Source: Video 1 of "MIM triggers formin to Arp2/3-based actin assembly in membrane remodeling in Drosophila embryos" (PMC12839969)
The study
The authors film and stain syncytial Drosophila embryos, in which nuclei divide near the surface in a shared cytoplasm. The plasma membrane forms a cap over each nucleus, with villous protrusions at cap edges and furrows between neighbouring nuclei. They test what the I-BAR domain protein MIM does to membrane, actin and endocytosis.

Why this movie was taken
It is the control for comparison with embryos with altered MIM levels. The living embryo, in syncytial cycle 12, expresses tGPH (gray), a GFP-tagged PH domain that labels the plasma membrane. The large panel is a grazing view of the surface; the strips above and at right appear to be the orthogonal (sagittal) views of the same volume, and the black corner is empty. No label names the marker or the cycle stage. The printed clock (min:sec) runs from 00:00 to 14:24 over 19 frames, about 48 s apart if evenly spaced. Scale bar 5 µm.

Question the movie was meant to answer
What do the membrane caps, their edges and the furrows look like during a syncytial cycle in a control embryo, and do they change over time?

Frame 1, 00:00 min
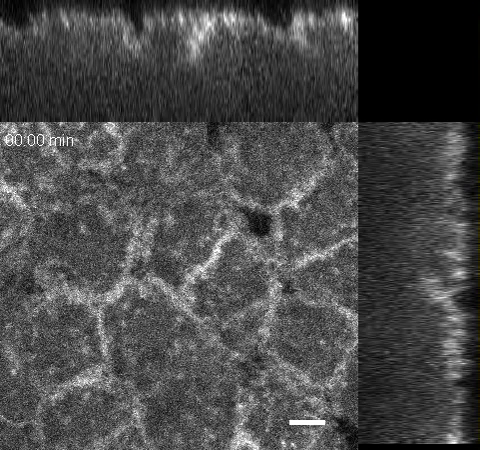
The syncytial embryo keeps its nuclei in one shared cytoplasm just under the plasma membrane, and that membrane organises itself around each of them. Over each nucleus, actin supports a bulging, villous cap. Where neighbouring caps meet, the membrane folds inward as a furrow, which in known syncytial cycles deepens toward metaphase, keeps adjacent spindles apart and then retracts. The cycle therefore demands rapid exchange between folded surface membrane, furrows and endocytic vesicles. MIM, whose I-BAR domain binds and curves membrane and links it to actin, could tune that exchange; this control sets the baseline.

At the start, the membrane is already partitioned but unevenly. tGPH outlines polygonal territories roughly 10–15 µm across, strongest where two apposed membranes, and probably villi, pack together at cap borders. Some borders are sharp, others broad, doubled or faint, and dark gaps at some junctions suggest caps that have not yet met. The sagittal views show short, slanting infoldings beneath a rough, tGPH-rich surface, so the furrows are shallow. This fits early cycle 12, with caps expanding toward each other, but without a nuclear marker, furrows retracting from the previous division remain possible. The speckle over cap interiors may be small protrusions, though noise limits that reading.

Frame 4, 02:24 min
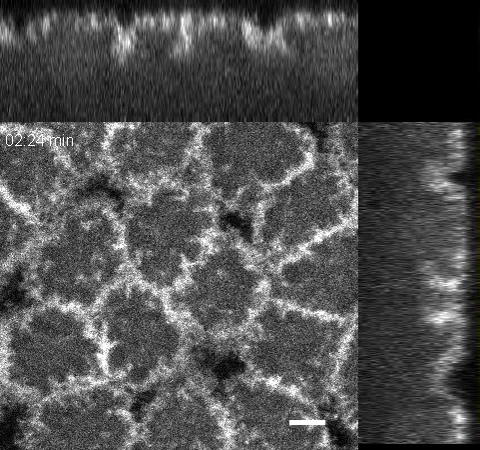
The embryo is gathering its surface membrane into distinct caps with folded, villous edges. Around the centre, caps first round off with fairly smooth outlines. By 01:36 their tGPH-rich rims have strengthened, and by 02:24 the rims are ragged, with short fingers reaching over the cap interiors, which look smoother. A broad territory that had no internal border now holds separate caps. The sagittal views show more distinct, upright infoldings, but little clear gain in depth, so edge remodeling outpaces furrow ingression here.

Actin assembly probably bulges the caps and supports the edge protrusions, keeping membrane in reserve for furrows. Part of the brightening could reflect a slightly deeper plane or more of the phosphoinositide that tGPH binds, but the changed edge shape argues for real folding. The dark gaps persist and new ones open, matching notches in the sagittal surface, so they are better read as clefts between domed caps than simply as gaps that expanding caps are closing.

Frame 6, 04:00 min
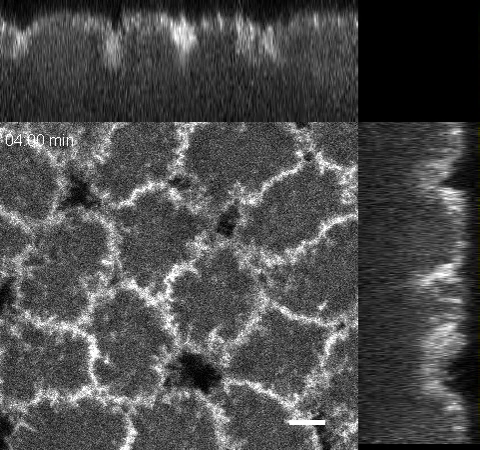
The caps are pressing against their neighbours, and their folded edges are consolidating into shared borders, the tops of furrows. By 03:12 several broad or doubled rims have begun to merge, and by 04:00 many are slightly narrower, more continuous tGPH lines, making the array more polygonal. The sagittal views show smoother domes separated by more distinct infoldings, with at most a slight gain in depth.

Cap expansion, probably driven by cortical actin growth, would bring the membranes together, while villous membrane at the edges could be taken into the furrow or endocytosed; tGPH cannot separate these routes. A slightly deeper plane could also sharpen borders. Folding has not ended: short fingers remain, including a hooked one between two caps at 03:12 and 04:00.

Closure is selective. Several small dark gaps shrink or close, while the large cleft below the central cap widens, so the total open area falls only slightly. Expanding caps can seal the narrow clefts between domes, but where several caps meet, their rounded corners can still draw apart.

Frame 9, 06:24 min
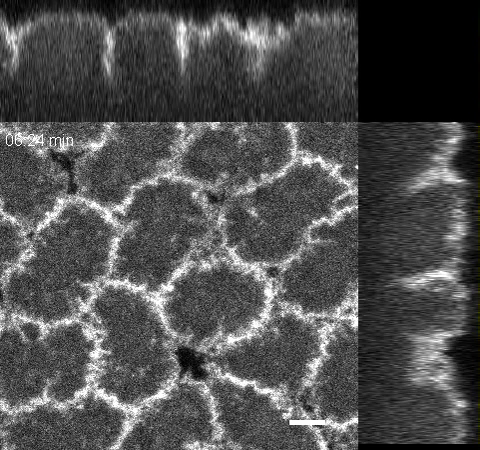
The caps are now extending the furrows between them inward, the step that had lagged behind edge remodeling. Tips are already deeper at 04:48, short, blurry infoldings become thin, upright tGPH lines by 05:36, and by 06:24 furrows reach about a quarter deeper than at 04:00, flanking flatter-topped domes. The furrows differ more in shape than in reach: one remains a broad, hazy trough, although its faint tip lies about as deep as its neighbours'. In known cycles this ingression, fed by vesicle delivery and probably by unfolding surface reserves, builds barriers before or during metaphase.

The edges keep exchanging membrane. The central cap loses its hooked finger between 04:48 and 05:36 and gains a more continuous, rounded rim, while other fingers persist. The membrane could have flattened into the border or been endocytosed.

Clefts beside several caps open or lengthen at 05:36, then mostly narrow, so sealing is reversible; a small focal shift could contribute. A lower-left cap and an upper-right one become notched, probably through local folding of their edges. Spindle elongation is an unlikely cause while furrows still ingress, because furrows in syncytial cycles retract from anaphase on (PMC5786337).

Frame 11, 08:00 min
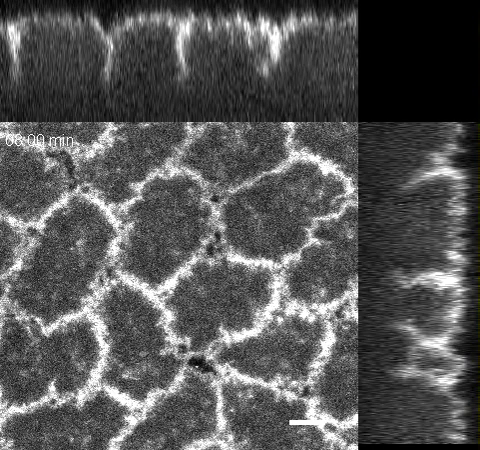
The caps are drawing their borders together while all their furrows deepen slowly. In the sagittal views, the broad trough condenses by 08:00 into a steep, tGPH-rich infolding, and most furrow tips advance by a similar small amount, about a tenth of their length. The lagging trough is therefore catching up in shape rather than in reach, as loosely folded membrane is packed into a single furrow.

The large cleft below the central cap shrinks to a slit over both intervals, and the membrane beneath it resolves from a broad haze into separate slanting folds. Neighbouring caps are probably pressing together as cortical actin expands them. The central cap becomes more angular, as expected where adjoining caps constrain each other. Sealing stays incomplete: small pores appear or persist where several caps meet.

The borders brighten but remain thick and fuzzy, about 1.5 µm wide, and a short finger persists at the central cap's lower edge, so membrane reserves are not exhausted. Brighter patches over some caps at 08:00 may be surface folds; a slightly shallower plane could also expose them. The notched caps have not divided.

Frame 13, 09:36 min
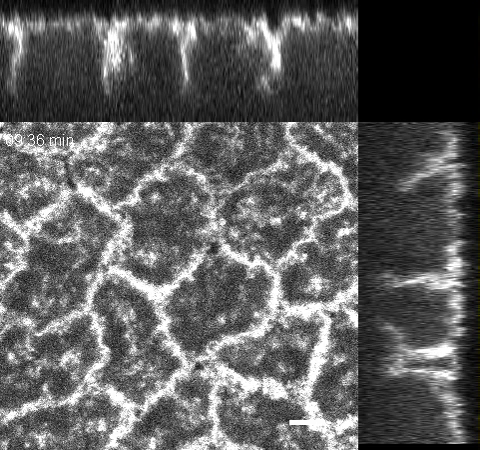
The caps are flattening against each other while their furrows lengthen, so the array is shifting from separate domes to a nearly level surface divided by deeper barriers. In the sagittal views, the notches above most furrows become shallower by 09:36, and nearly all infoldings gain depth, by about a sixth since 08:00. One looks broader, perhaps because the section cuts it obliquely.

Cap edges lose fingers as the tops gain texture. The central cap loses its lower finger and the lower-left cap's spur shortens, but the borders stay bright and about as thick as before, so membrane is still densely packed there. From 08:48, and strongly by 09:36, tGPH-rich patches and short ridges appear over most cap interiors. These are probably folds or villi on flattened tops now meeting the imaging plane. A shallower focus alone should widen the clefts, but the large one shrinks to a pore. Endocytic membrane or local phosphoinositide enrichment remains possible.

This renewed deepening fits metaphase: in cycle 12 a second ingression phase, when present, begins near its start and ends at anaphase (PMC5786337).

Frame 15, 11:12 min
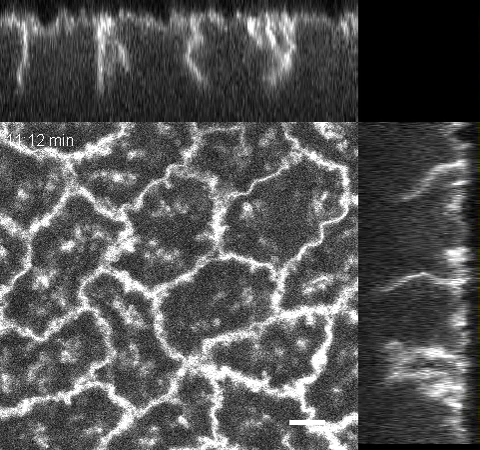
The furrows have stopped gaining much depth and are reorganising laterally, as expected if ingression is nearing its metaphase peak. Sagittally, most tips stay at a similar depth, but by 11:12 several furrows bow or kink. Some are now crisp single lines, while others remain broad or branched. Bending could reflect push and pull from spindles or slack membrane; this marker cannot distinguish them.

The caps have sealed most of their remaining clefts. The pore above the central cap shrinks to a faint spot and the one below it closes by 10:24, as does the gap at the upper-left junction, and a faint border becomes a thin tGPH line. Edges that had stayed thick throughout ingression now narrow, from about 1.6 to 1.4 µm by 11:12, leaving a nearly continuous polygonal network. Membrane has probably zippered together, with excess folds flattened or endocytosed, although a slightly deeper plane could also sharpen borders.

Cap-top patches condense into fewer clusters against darker interiors, probably residual villi. Small dips now appear over some caps, so the nearly level surface did not last everywhere.

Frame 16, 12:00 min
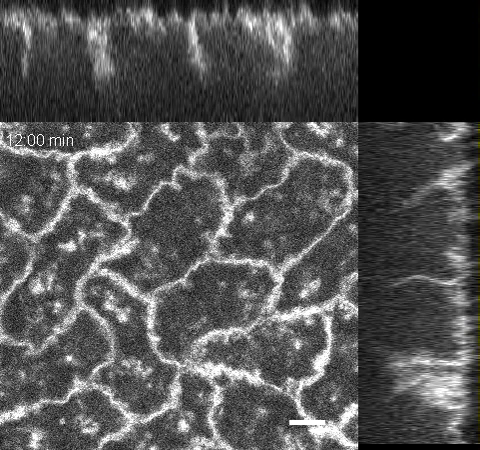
The furrows appear to have passed their deepest point and begun to retract. In the sagittal views most tips end closer to the surface than at 11:12, while the surface itself stays at about the same level, and several furrows look fainter or blurrier. Lower signal could hide thin tips, so the extent is uncertain. One bowed furrow has straightened and a branched one now reads as a single broad band, which suggests that membrane is being rearranged as well as withdrawn.

The caps are stretching at the same time. The large cap at upper right loses the steps in its lower border and becomes a smooth oblong, and the cap to the lower left of the central one is waisted, with its tGPH-rich patches now gathered in two lobes. Together with shortening furrows, this fits anaphase, when furrow retraction begins in known syncytial cycles (PMC5786337) and elongating spindles probably pull caps toward a two-lobed form. No border yet divides these lobes and no spindle is visible.

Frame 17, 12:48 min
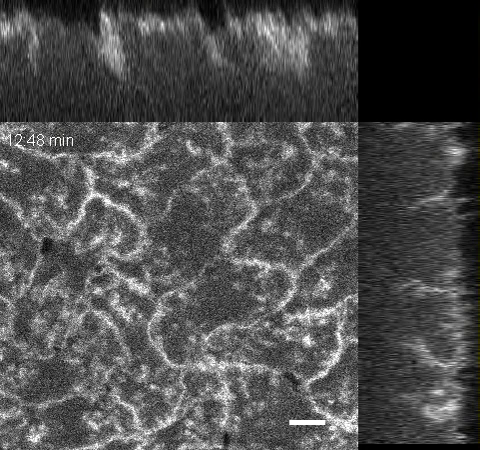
The caps are losing their tight, shared borders, as expected when furrows disassemble in late mitosis. The tGPH network becomes fainter and broken, most clearly along the upper-left edge of the central cap, where only a weak trace still separates it from its neighbour. Dark clefts reopen at several sealed junctions. Sagittally, one dip opens directly above a furrow, as if caps are parting from the top, while another spreads across most of a neighbouring cap's top, so cap surfaces are sinking as well. Furrow tips keep rising, by somewhat less than in the previous interval, while their signal drops sharply; lost signal could exaggerate the shortening.

Cap interiors fill with irregular tGPH-rich ridges. Membrane leaving the furrows may be returning to the surface as folds or villi, though endocytosis could also remove it. Remaining borders curve more, suggesting slack or uneven pulling.

The whole array moves about 1.5 µm sideways, perhaps with the cytoplasmic surges known during syncytial mitosis. Because the sections now cross different sites, and a shallower plane would add texture, furrow loss remains provisional. The waisted cap shows no clear dividing border.

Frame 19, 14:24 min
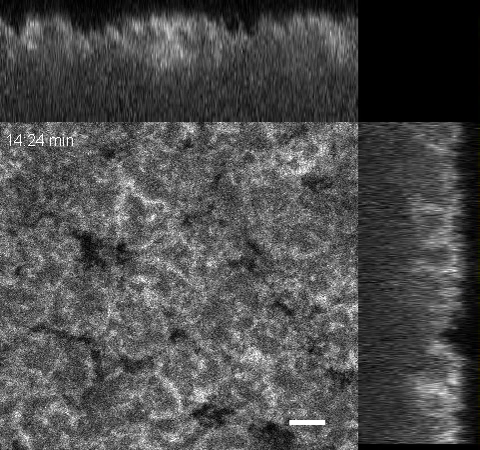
The embryo is dismantling its furrows and returning to a rough, weakly partitioned surface, as expected in late mitosis. By 13:36 the tGPH borders blur and break up, while sagittally the furrows broaden and fade but still reach inward. By 14:24 most of the network is gone, leaving a few short border arcs, and most upright furrows have given way to a shallow haze beneath a notched surface. The array keeps moving sideways, nearly 3 µm per interval, so the sections cross new sites, but both of them show the loss, which is therefore no longer provisional.

The caps now part as low domes. Some clefts follow old borders, but once the drift is allowed for, two of the larger ones at 13:36 lie within former caps: one across the elongated cap at left, the other at the waist of the two-lobed cap beside the central one. Daughter caps are probably separating there, as expected after anaphase, although complete pairs are not outlined. By 14:24 branching clefts run between domes, and one curves around a rounded cap at lower left.

Texture spreads almost everywhere, so furrow membrane is probably being stored partly as surface folds or villi, with endocytosis removing some; dispersal of tGPH's phosphoinositide could add to the dimming. The rough, shallow state resembles the start, supporting one near-complete cycle.

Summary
The syncytial embryo separates nuclei in shared cytoplasm by repeatedly folding its plasma membrane into caps and furrows, then taking those folds apart. Known work attributes this to actin assembly, vesicle delivery and endocytosis; tGPH shows only the membrane result.

At 00:00 the membrane is weakly partitioned, with broad, broken borders and shallow infoldings. By 02:24–04:00 caps gain ragged, tGPH-rich rims that press into shared borders, leaving clefts at junctions. Furrows deepen steadily from 04:48, become thin and upright from 05:36, and by 09:36 reach roughly 1.6 times their 04:00 depth. Meanwhile caps flatten and most clefts seal. Borders brighten but stay about 1.5 µm thick during this deepening; they narrow only from 10:24, as depth levels off, giving a nearly continuous polygonal network by 11:12. At 12:00 many caps are elongated and furrow tips begin to rise, which fits anaphase, when syncytial furrows are known to retract (PMC5786337). Borders break up from 12:48, and by 14:24 a rough surface with clefts and shallow haze remains. Mitotic stages are inferred, since nuclei and spindles are unlabelled.

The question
The movie answers clearly that caps, edges and furrows all change in this control embryo. Caps start poorly separated (00:00), become domes with ragged, fingered edges (02:24–04:00), flatten into polygons (09:36–11:12), elongate (12:00) and lose their borders (14:24). Edges go from villous and thick to narrow and smooth, mostly late (10:24–12:00). Furrows go from short and hazy to long and upright, then mostly disappear; the sagittal views show this best at 00:00, 09:36 and 14:24.

It answers only partly how these changes map onto cycle stages or where membrane goes, because it lacks nuclear, actin and endocytic markers. One embryo also cannot show normal variation, or MIM's role.

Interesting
1. Cap edges fold before furrows lengthen appreciably (02:24 versus 04:48–09:36), yet borders do not thin while furrows deepen; they thin once depth levels off (10:24–12:00). Edge folds could be a membrane reserve for furrows, but the steady thickness means any reserve is either replenished or not the main source. The order is fairly certain; the transfer is a guess. Photoconverting a membrane-anchored protein at the edges and following it, with and without dynamin inhibition, would test it.

2. tGPH-rich patches cover most cap tops by 08:48–09:36, then gather into fewer clusters by 11:12–12:00. In the study's mim-knockdown movie, far denser winding ridges cover the cap tops from about 08:00 on its own clock, which favours surface folds or villi, though endocytic sites or local phosphoinositide enrichment remain possible. Their appearance is fairly certain, although focus may contribute; their identity is not. Imaging tGPH with a lipid-independent membrane marker, actin and clathrin would separate these.

3. Junctions where several caps meet are among the last sites to seal (09:36–10:24), but the clefts that reopen late are not all there: at 13:36 two of the larger ones lie within former caps, one at the waist of a two-lobed cap. They could be gaps between daughter caps rather than failed old contacts. I am moderately sure of the positions, since the array drifts about 4 µm between 12:00 and 13:36. Full 3D tracking with labelled chromosomes and actin would test this.

